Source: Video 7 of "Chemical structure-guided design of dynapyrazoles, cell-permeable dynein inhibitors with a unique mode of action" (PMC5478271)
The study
The authors redesign ciliobrevins, known cell-permeable inhibitors of the minus-end-directed microtubule motor dynein, into more rigid compounds, and test the new compounds on purified dynein and in living cells.

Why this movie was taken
It belongs to a set of three on lysosome transport in neurites of CAD cells, a mouse neuron-like line that grows neurites without serum; this transport uses kinesins and dynein 1. The companion movies show solvent control (0.1% DMSO) and 3.5 µM compound; this one is captioned as 5 µM of compound 8 (dynapyrazole-A). Cells were kept in serum-free medium for 24 h, treated for 60 min, then labelled with LysoTracker Red, which marks lysosomes (shown here in greyscale, bright = dye), and filmed immediately at 37 °C on an inverted fluorescence microscope. Single panel; one image per second for 1 min; printed clock is min:sec (00:00 to 01:00); each time point appears about twice in the file. Scale bar 10 µm.

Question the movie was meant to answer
How do lysosomes in the neurite behave over one minute in the presence of the compound: do they move, in which directions, and how far?

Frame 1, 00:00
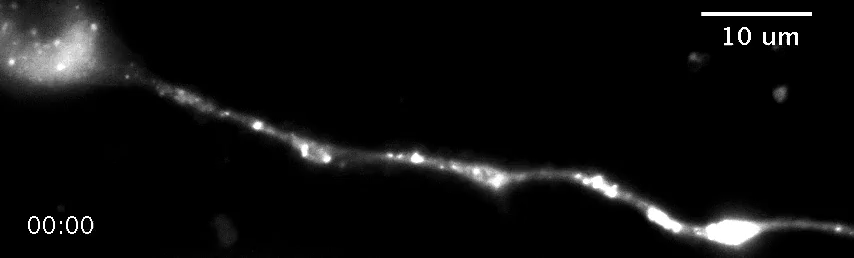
The CAD cell has sent a neurite from its cell body, and lysosomes travel along the microtubules inside it. Kinesins carry them toward microtubule plus ends and dynein 1 toward minus ends. In axon-like processes, where most plus ends point away from the cell body, that means outward and homeward respectively, though microtubule polarity is not shown here. LysoTracker collects in acidic compartments, so the lysosomes that carry it still hold a low internal pH. After an hour in 5 µM dynapyrazole-A, the test is whether they still move. A pure dynein block should mainly remove homeward runs, but opposing motors on one cargo often depend on each other, so outward runs could fail too.

At the start, lysosomes are spread unevenly along roughly 70 µm of neurite. Some sit as separate puncta in thin stretches, while many crowd into swellings, the largest a densely labelled one about 5 µm long far from the cell body, where individual organelles can't be resolved. The cell body holds a few distinct puncta over a diffuse glow, probably out-of-focus dye in its thicker volume. The crowding could reflect stalled transport, but untreated neurites also store organelles in varicosities, so one frame cannot tell; movement has to be judged from the next minute.

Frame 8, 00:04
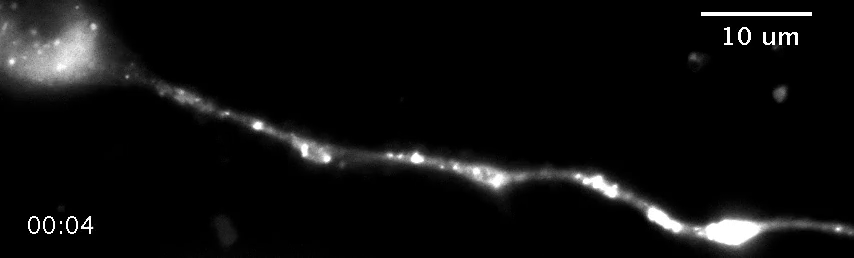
Over these four seconds no resolvable lysosome makes a run in either direction. The isolated puncta in the thin stretches are the best test, because nothing crowds them, and each keeps its place and its spacing from its neighbours. The clusters in the swellings also hold their outlines, and so do the puncta in the cell body. In other neurons, motor-driven lysosomes typically travel at about 0.5 to 2 µm per second, so one in steady transport would have moved roughly 2 to 8 µm, easily seen against the scale bar.

The lysosomes are therefore not being carried along processively, and the stillness so far includes outward as well as homeward travel. That would fit the loss of dynein also disabling kinesin-driven runs, but untreated lysosomes often pause for several seconds, so this interval alone can't separate a block from a pause. In the densest swelling, the merged bright signal could hide small internal shuffles.

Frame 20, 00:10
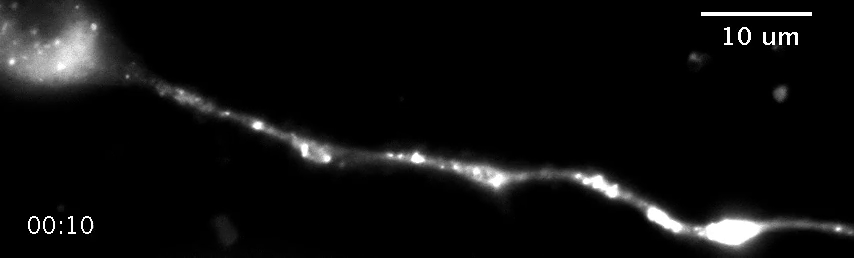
The lysosomes stay parked for another six seconds, so the standstill now spans ten. Lysosomes in the thin stretches, including the one beyond the largest swelling, keep their positions, and none leaves or joins a cluster. At one image per second, a bright lysosome crossing the gaps between clusters should have been caught, yet none appears in either direction. At the speeds cited earlier, ten seconds of steady transport would cover about 5 to 20 µm, so a pause shared by every resolvable lysosome is becoming a less likely explanation, though not excluded.

General energy failure also looks less likely. The dye was added after the hour in compound, so these lysosomes were still acidic enough to take it up, and the proton pump that acidifies them needs ATP. The lysosomes are probably held by inactive motors, tethers or crowding; these frames cannot distinguish among those, or show whether the microtubule tracks are intact.

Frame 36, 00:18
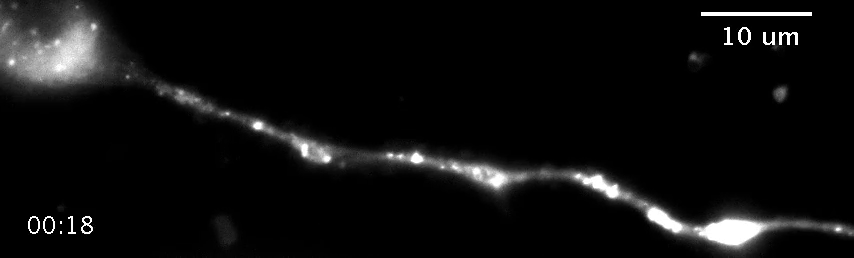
The neurite's lysosomes remain parked, extending the standstill to 18 seconds. The separate puncta between the swellings, and the one beyond the largest swelling, stay in place, and no lysosome crosses a gap in either direction. In the cell body, some faint puncta look slightly different, but small shifts there can't be separated from changes in focus.

This weakens the idea that only dynein's homeward runs are lost. If kinesins were still working unopposed, lysosomes should leave the clusters nearer the cell body and collect farther out, yet those clusters keep their puncta and the far swelling does not visibly enlarge, although its saturated signal could hide a few arrivals. Probably the opposing motors are both failing to move cargo, either because kinesin-driven runs depend on dynein or because the compound also affects something else. Comparison with the solvent control is needed to attribute the arrest to the compound.

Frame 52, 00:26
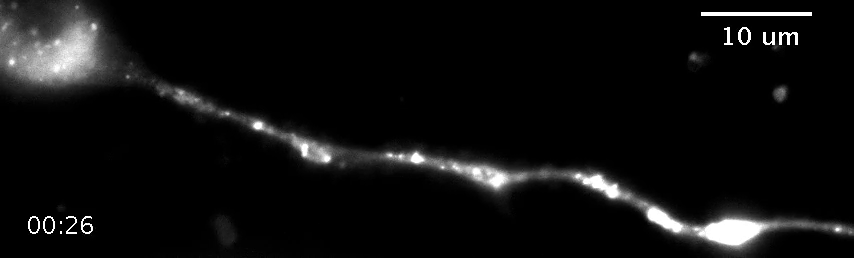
The lysosomes stay parked for another eight seconds, bringing the standstill to 26 seconds. No resolvable lysosome runs outward or homeward, and none visibly leaves or joins a cluster. Even the small puncta in the thin stretch between the middle swellings keep their order and spacing, so the arrest isn't limited to large or crowded organelles.

The lysosomes also show little visible wandering. Organelles that had simply come off their tracks might drift back and forth, but these hold position to within a fraction of a micron. They are probably confined, perhaps by motors that stay bound to microtubules without stepping, by tethers, or by the dense cytoplasm of a narrow neurite; slow diffusion could still be too small to see here. LysoTracker signal shows no obvious loss and the neurite neither retracts nor forms new swellings, so transport is still without visible collapse of the neurite or a general loss of lysosomal acidity.

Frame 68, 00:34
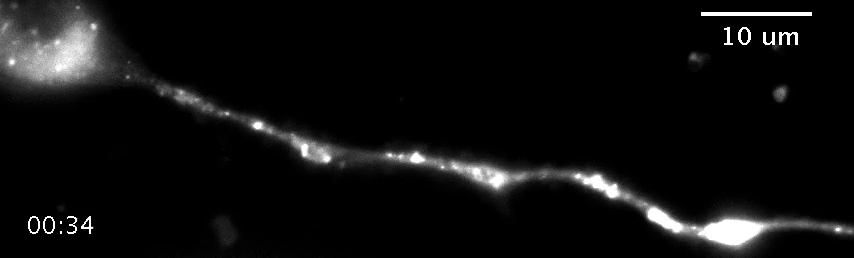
Most lysosomes stay parked for another eight seconds, so no long run, outward or homeward, has occurred in 34 seconds. The longer record also argues against motors that are merely slowed on every cargo: the isolated lysosomes in the thin stretches, including the bright one beyond the largest swelling, have shifted by less than roughly half a micron since the start, so any steady net creep is below about 0.02 µm per second, far under the transport speeds cited earlier.

The arrest isn't perfectly rigid, however. After about 00:28 a lysosome just on the cell-body side of the largest swelling and a faint one in the tapering neck each shift about a quarter of a micron homeward, while their neighbours hold still, so a drift of the whole neurite can't explain it. A balanced tug-of-war that slips for a moment, a brief step by a surviving motor, or slack in a tether would all look like this. Motors that are not stepping, or lysosomes held by tethers, still best explain the rest; small rearrangements inside the crowded swellings would escape detection.

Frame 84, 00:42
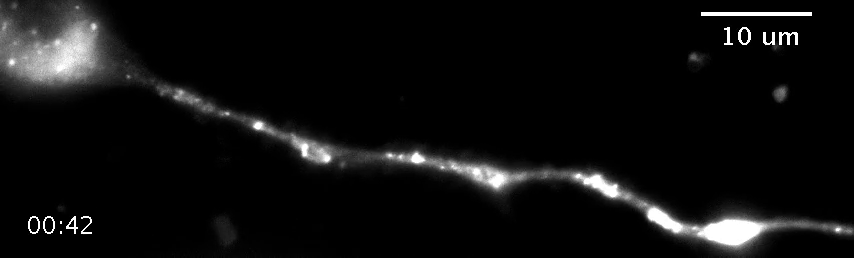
One lysosome now starts to move homeward. From about 00:36 it separates from the crowd in the cluster nearest the cell body and slides about half a micron, reaching that cluster's cell-body edge by 00:42. In the same seconds a punctum in the middle of the neurite and the faint one in the neck shift about a quarter of a micron the same way. Most other lysosomes remain parked, none runs outward, and none passes through the tapering neck.

Small shifts that share a direction are more than jostling. If plus ends point outward here, they suggest that a little dynein still pulls, although tension in the cytoplasm or a kinesin on a reversed microtubule could do the same. Illumination can damage dye-loaded lysosomes and might itself stop transport, but these lysosomes were already still in the first seconds and if anything move slightly more now, so damage building up during filming is an unlikely cause. The arrest probably developed before imaging, consistent with the hour in dynapyrazole-A, but only the solvent control can rule out a neurite that was already inactive.

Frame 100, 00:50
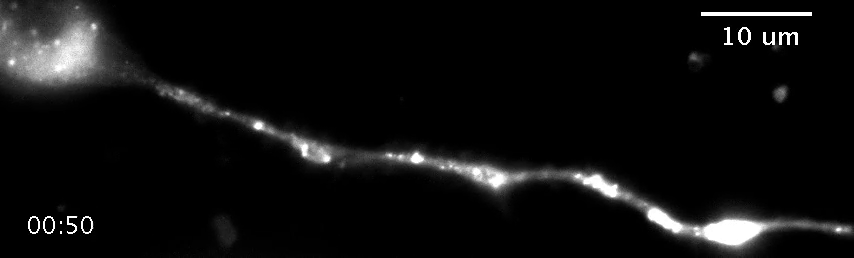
The lysosome that began sliding homeward has now left its cluster. It covers another half micron, at about 0.06 µm per second, and by 00:50 sits in the dimmer gap between the two clusters nearest the cell body. This is motion along the neurite, sustained and in one direction, but roughly ten times slower than the transport speeds cited earlier.

Three other lysosomes also shift homeward. The punctum in the neck dims sharply after about 00:44 as it moves about 0.4 µm toward the cell body, so it probably slipped in depth as well. A lysosome at the near edge of the largest swelling pulls out by about 0.4 µm and then begins to fall back, as if a brief pull were followed by release or recoil. At the far end, a faint lysosome farther out than the parked bright one creeps a few tenths of a micron inward. Most lysosomes stay where they were and none makes an outward run. Homeward movement is therefore not completely lost: probably a few dynein teams still engage weakly, or the cargoes are being dragged against tethers, but nothing here crosses more than a micron or so.

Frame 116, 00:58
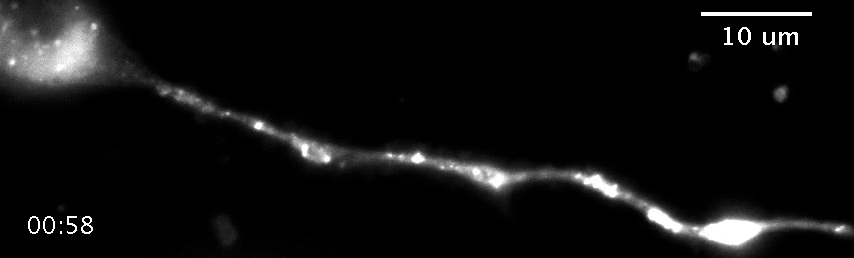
The slow homeward lysosome crosses the gap and enters the next cluster toward the cell body, adding about 0.6 µm in these eight seconds. At the far end, the faint outer lysosome creeps in about half a micron until it touches the parked bright one, so what looks like one lysosome changing outline is two lying side by side. The lysosome that had pulled out of the largest swelling has slipped back to its edge. These movements are real but tiny, and the isolated lysosomes elsewhere in the thin stretches are still close to their starting positions, with net creep below roughly 0.01 µm per second.

For this neurite, long-range transport is absent in both directions, and what survives is a few slow movements of a micron or two, mostly homeward. At the speeds cited earlier, a lysosome in steady transport could have covered about 30 µm or more, a large part of the visible neurite. Residual dynein acting against tethers or crowding would fit the homeward bias, if plus ends point outward. The missing outward runs could mean that kinesin-driven movement depends on full dynein activity, but an effect on kinesins or microtubules would look the same. Separating these would need recovery after washout and images of the microtubules.

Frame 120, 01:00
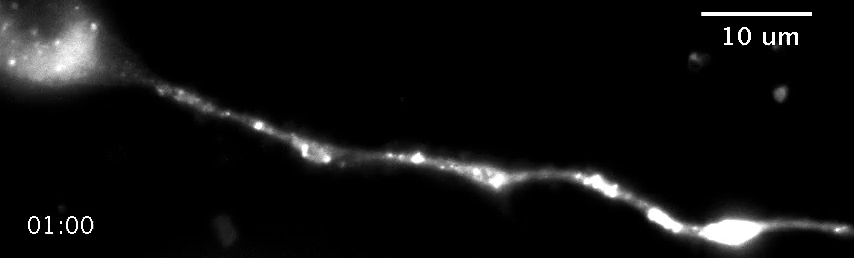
The slow homeward lysosome makes its quickest move in the last two seconds, about half a micron, and ends at the cell-body side of the cluster it had entered. Since about 00:36 it has travelled roughly 2 µm, at 0.08 µm per second on average and about 0.25 µm per second at the end. The short burst suggests a motor pulling in fits against resistance rather than passive drift, though which motor is not shown. The rest of the neurite keeps its places, and no lysosome has made an outward run.

Apart from these few movements, the final arrangement matches the starting one, with the heaviest lysosome load in the far swelling. That load was therefore not visibly built up by traffic during filming. Dynein may have weakened first, letting kinesins carry lysosomes outward until they stalled too, but the swelling could equally have been there before treatment. One neurite over one minute shows transport already nearly arrested; it cannot show when the arrest began, whether it reverses, or how common such surviving runs are.

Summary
In a CAD-cell neurite, kinesins and dynein 1 normally haul lysosomes along microtubules in opposite directions. After an hour in 5 µM dynapyrazole-A, this neurite's lysosomes were already parked at 00:00, some as isolated puncta and many crowded into swellings, with the heaviest load in the far swelling. For the first half minute none crossed a gap between clusters, and the isolated ones shifted by less than about half a micron. From about 00:28 a few lysosomes shifted slightly, mostly homeward. One left the cluster nearest the cell body after about 00:36, crossed the gap and joined the next cluster, covering about 2 µm by 01:00. At the far end a faint lysosome crept in until it lay beside a parked one, the neck punctum dimmed as it shifted about 0.4 µm toward the cell body, and one lysosome pulled out of the far swelling and slipped back. All others held their places. The lysosomes kept their LysoTracker signal and the neurite kept its shape, so transport was nearly arrested without visible collapse or general loss of acidity.

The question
Nearly all resolvable lysosomes stayed within a fraction of a micron for the whole minute. The farthest traveller moved about 2 µm homeward at roughly 0.08 µm per second; no outward run was seen. In the companion solvent control, many lysosomes cross gaps in both directions, with two traced runs near 0.4 µm per second, and the pattern of puncta is largely rearranged within the minute, whereas here it is almost unchanged. The companion neurite at 3.5 µM lies between, with a few slow gap crossings. The compound therefore probably causes the arrest, but this is one neurite per condition without a pre-treatment record, the saturated swellings hide internal movement, and dim lysosomes could escape detection.

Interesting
1. Outward runs are missing along with long homeward ones. In other axons the related inhibitor ciliobrevin D also impaired lysosome transport in both directions, which may reflect motors that depend on each other or off-target effects [PMC4491617]. The absence is clear here; its cause is uncertain. Test purified kinesins with the compound, image microtubules, and compare dynein knockdown and washout.

2. The few surviving movements are slow and mostly homeward, the direction expected to be lost if dynein were fully blocked and plus ends point outward. Some dynein may still work weakly against tethers or crowding, or microtubule polarity may be mixed. The movements are clear, their motor is not. Faster tracking with labelled microtubule plus ends, at several doses, would help; if they are residual dynein, they should vanish at higher dose or after dynein depletion.

3. The far swelling holds the heaviest lysosome load but does not visibly grow. Kinesins may have filled it during the hour before filming, if dynein failed first, or it may be an older varicosity. Confidence is low, because its formation was not filmed and saturation hides arrivals. Imaging the same neurite from before compound addition, with shorter exposures, would distinguish these.

